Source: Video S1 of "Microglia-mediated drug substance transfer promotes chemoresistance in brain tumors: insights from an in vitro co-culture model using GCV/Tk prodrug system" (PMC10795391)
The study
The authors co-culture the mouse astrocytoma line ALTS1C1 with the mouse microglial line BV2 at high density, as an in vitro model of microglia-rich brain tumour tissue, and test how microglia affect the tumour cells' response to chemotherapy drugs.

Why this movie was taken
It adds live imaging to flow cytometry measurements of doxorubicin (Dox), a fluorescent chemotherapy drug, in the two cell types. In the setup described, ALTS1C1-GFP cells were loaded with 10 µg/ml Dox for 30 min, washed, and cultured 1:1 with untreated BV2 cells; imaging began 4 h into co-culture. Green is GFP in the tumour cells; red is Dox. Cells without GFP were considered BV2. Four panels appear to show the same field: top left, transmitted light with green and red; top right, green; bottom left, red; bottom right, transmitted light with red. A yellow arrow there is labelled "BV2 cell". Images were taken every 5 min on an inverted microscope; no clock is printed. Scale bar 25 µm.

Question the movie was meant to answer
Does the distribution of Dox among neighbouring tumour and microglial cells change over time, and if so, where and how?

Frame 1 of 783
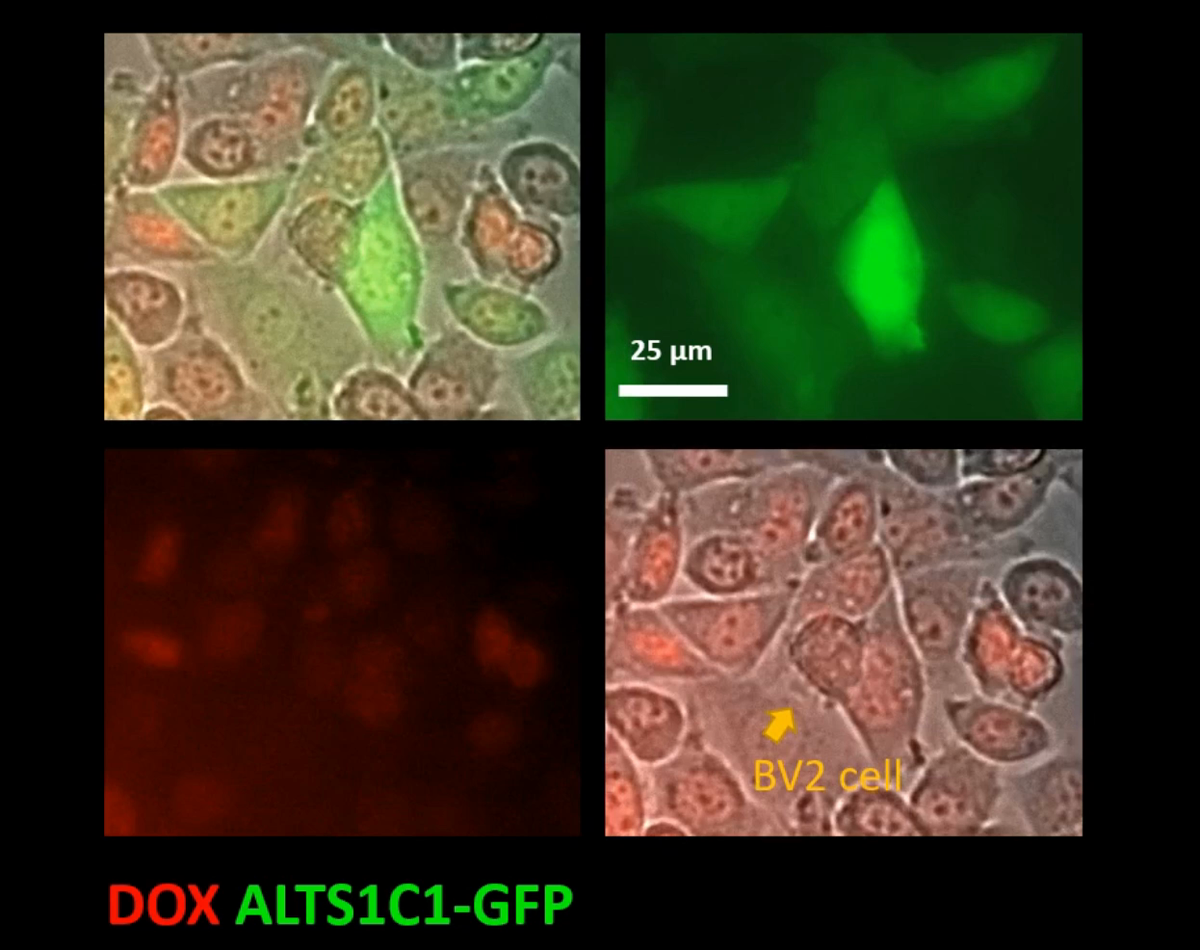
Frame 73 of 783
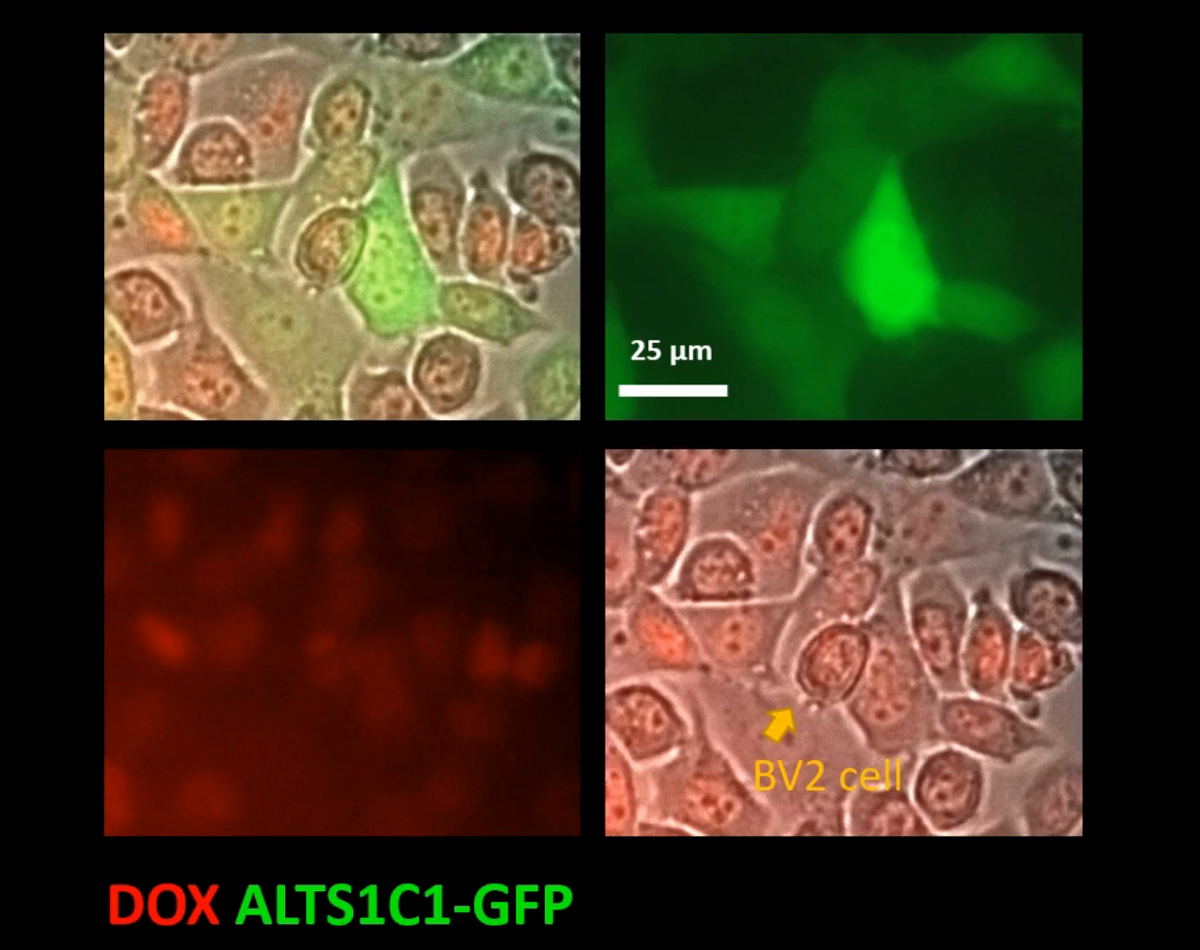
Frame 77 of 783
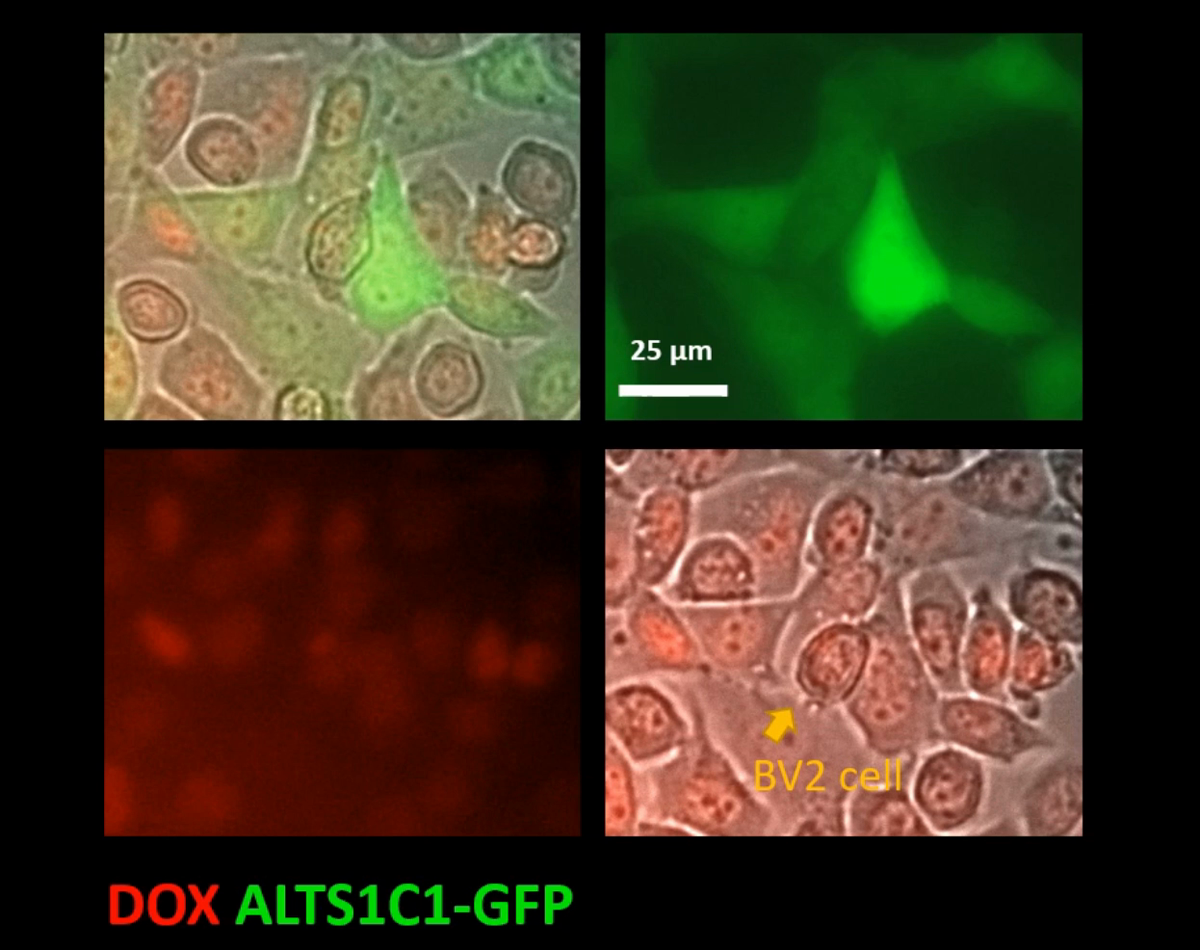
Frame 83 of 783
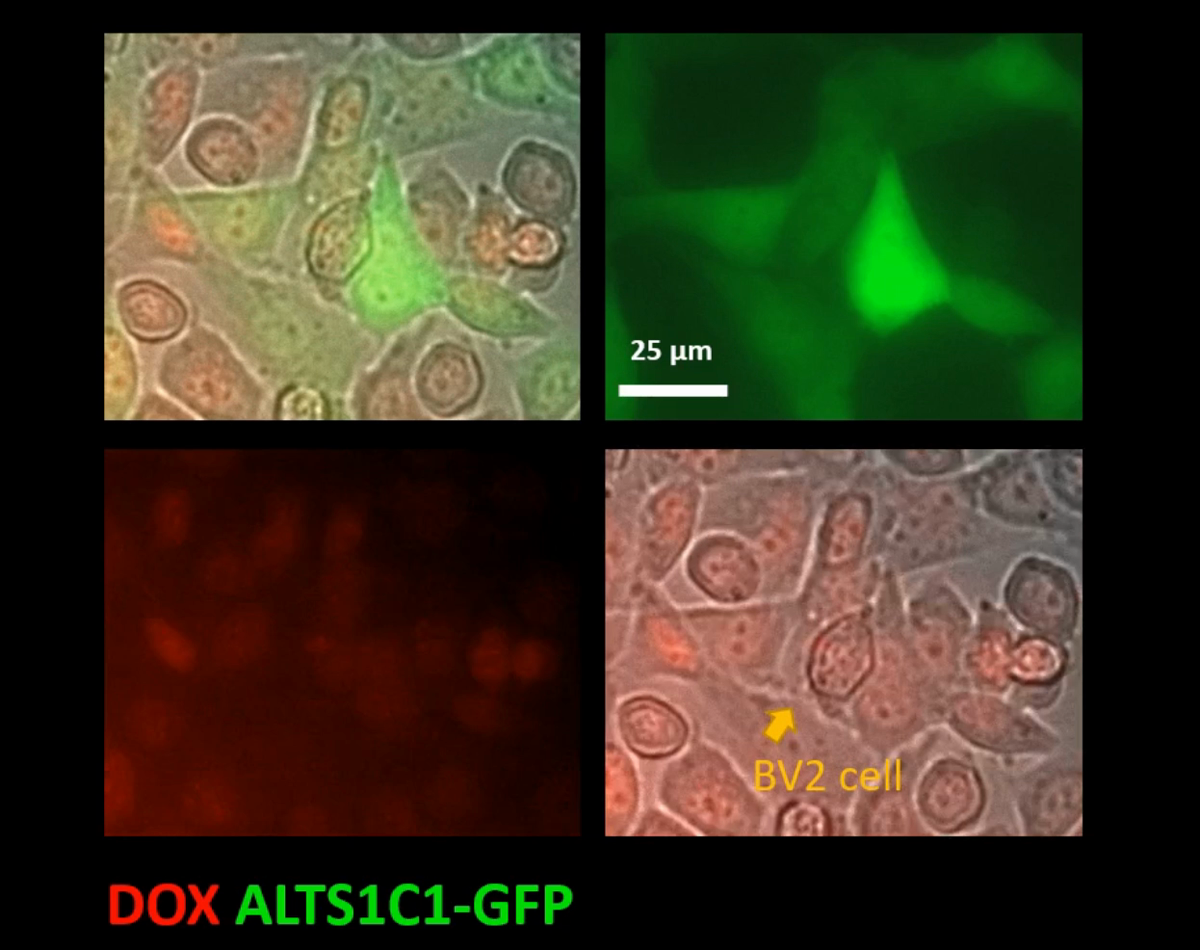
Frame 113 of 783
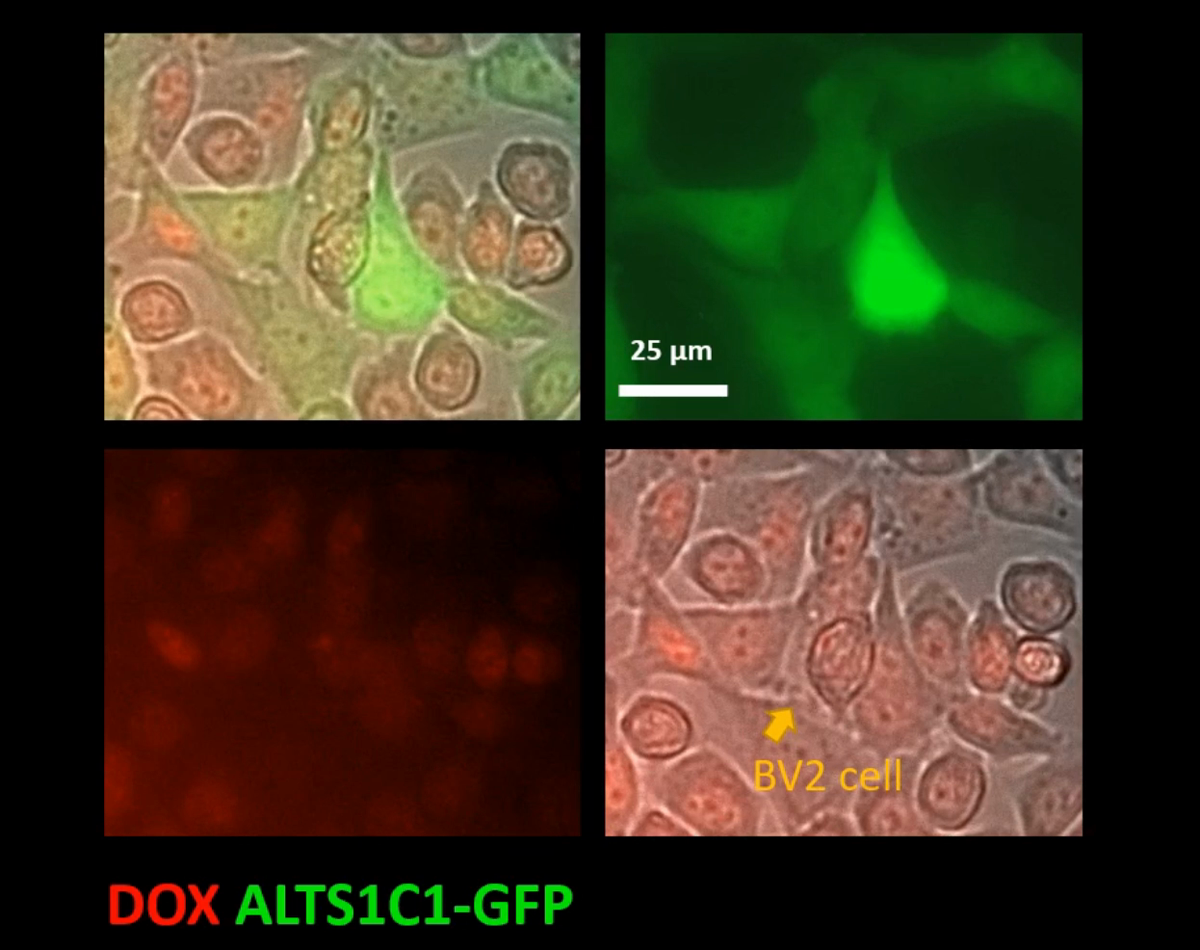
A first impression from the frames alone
Initially faint GFP-poor cells gain Dox gradually while clearly GFP-positive nuclei stay nearly flat. Seen: across the single real sequence (16 images, replayed later), several weak GFP-poor cells come to stand out above the local haze and the arrowed BV2 cell strengthens modestly. The rise runs on both sides of the one-step focus change, and in the cell beyond the tumour cell the late signal looks nuclear. Known: Dox can leave cells, diffuse and bind DNA. Inference: released drug is being redistributed to poorer cells, including cells with no obvious engulfment of GFP material. Rounding, focus and rising haze can inflate the gains, and the donors are not identified.

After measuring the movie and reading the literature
Dim unlabelled cells slowly brighten with cancer drug
In one film of about 70 minutes, all eight measured cells that lacked the tumour label and began dim gained red doxorubicin signal, while most of ten labelled tumour cells stayed level or lost contrast; slow drug uptake fits, but a mid-film change of focus accounts for part of the difference and the drug's source was not tested.

The tests that would settle this finding cannot be run on the movie: there is no microglial label, no focal stack, no unloaded control and no second field. What can be checked is whether red doxorubicin (Dox) signal changes differently in GFP-poor and GFP-positive cells. The file holds about 15 usable images, roughly 70 minutes, replayed about four times.

It does change. Over the whole series all eight GFP-poor cells that start faint gain red signal above their surroundings, by 3.5 to 14.7 grey levels, while only two of ten GFP-positive cells rise, by at most 2.8. The merged panel gives the same 8 of 8. GFP-poor cells that start bright do not gain (0 of 4), so this is not a property of all unlabelled cells.

The weak point is focus. Between images 6 and 7 the focus shifts, and all ten GFP-positive cells lose contrast at that moment against five of eight faint cells. Before the shift seven of eight faint cells rise against three of ten GFP-positive, but a wide measuring disk, which is less sensitive to focus, does not separate the groups (p=0.12). After it, most cells of both kinds rise. Part of the divergence is therefore optical, and adding cells weakened my first, cleaner result.

Optics may not be everything. Two gaining cells are flat, with nucleoli visible from the start. Cells matched for starting signal split by GFP, and faint cells overtake GFP-positive ones in raw brightness, which global display scaling cannot produce. In three cells the signal peaks at the nucleus.

I judge slow Dox uptake by these faint cells the likeliest account, at about 45%, with focus and height change at about 35%. Seen: the gain in eight cells. Untested: that they are BV2, that the drug came from tumour cells, and by what route. No donor is seen to empty.

The paper makes uptake unsurprising. Its flow cytometry shows 40.6% of BV2 Dox-positive at 4 h, and a smaller gain across a transwell (1.6 versus 4.2). Its Fig. 4g follows one clump for 20 minutes and no per-cell time course is plotted; Fig. 5 has no Dox imaging. Transfer of Dox between living cells is known, for example through nanotubes, and release from primed stromal cells has been proposed. What remains new is small: a graded gain in eight cells of one field, beyond the single event the authors describe.

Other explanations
1. Focus or height change favouring thicker GFP-poor cells, about 35%.
For: the step lowers 10 of 10 GFP-positive cells but only 5 of 8 faint ones; wide-disk separation before the step fails; 7 of 10 GFP-positive cells rise after it; several GFP-poor cells round up.
Against: 7 of 8 faint cells rise before the step with the nuclear disk; flat B and C gain; blurring by sigma 6 px changes contrast by only about 8-20%, less than the rises in A, C and O. A gaussian blur is a crude stand-in for a real focus shift.

2. Dox already inside these cells moving or becoming unquenched, or being concentrated by shape, about 12%.
For: 4 h of co-culture came before imaging. Against: wide-disk signal rises over the whole series in 8 of 8. Not separable in widefield display data.

3. Display scaling, black clipping or additive haze alone, about 5%.
For: 3.6% of pixels are clipped in image 0 and the ring offset grows to about +20. Against: result without image 0, merged panel, rank reversals, start-matched cells.

4. Regression to the mean, bleaching, or choice of cells, about 3%.
For: gain falls with starting contrast (rho=-0.75), and faint cells were chosen as faint. Against: start-matched cells split by GFP; adding unchosen cells kept the result.

The paper's clump transfer by contact is a route rather than a rival to gain. It is untested here for the cells without an arrow.

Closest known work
Nearest: PMC10795391 (source, opened). Same cells, drug and movie; it already reports bulk BV2 gain, including a small contact-free part. Left as new: a per-cell time course showing a graded gain in 8 of 8 faint GFP-poor cells beyond the single clump event, in one field.

PMC6013499 (opened, passages): time-lapse transfer of Dox from loaded to recipient cancer cells through tunnelling nanotubes. Same: live redistribution of Dox between cells. Differs: cancer-to-cancer, visible conduits or granules.

PMC6815965 (opened, passages): Dox-loaded macrophages pass Dox to A549 cells through conduits. Opposite direction.

PMC3243689 (opened, passages): primed stromal cells release paclitaxel; it cites 1999 work proposing a stromal doxorubicin reservoir that releases drug to neighbours. Donor and drug differ, and there is no imaging of recipient nuclei over time in what I read.

PMC4711745 (abstract opening only): macrophages as a platinum pro-drug depot. Opposite direction.

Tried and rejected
- Replays as replicates: rejected, same images.
- Global display scaling as full explanation: rejected.
- Rounding as full explanation: rejected for flat B and C only; not excluded as a contributor elsewhere.
- 'All GFP-poor cells gain': rejected, 0 of 4 initially bright ones do.
- 'Gain depends only on starting brightness': not supported by start-matched cells.
- My own first result of complete separation before the step (7 versus 5 cells, p=0.0025): weakened when more cells were added (4 of 8 above the GFP-positive maximum, p=0.0085) and lost with the wide disk (p=0.12).
- Selective rise after the step: not significant at the main setting (p=0.0545), though p=0.006 in the merged panel, where only 2 of 8 exceed the GFP-positive maximum.
- Loss from Dox-rich donors: their fall is largely at the focus step and 3 of 4 rise afterwards, so it is not evidence of donation.
- GFP value of cell B in the green panel: discarded, the disk overlaps the scale bar.
- Literature searches on titles and abstracts found no single-cell time course of Dox entering microglia from loaded tumour cells; this is not proof of absence.

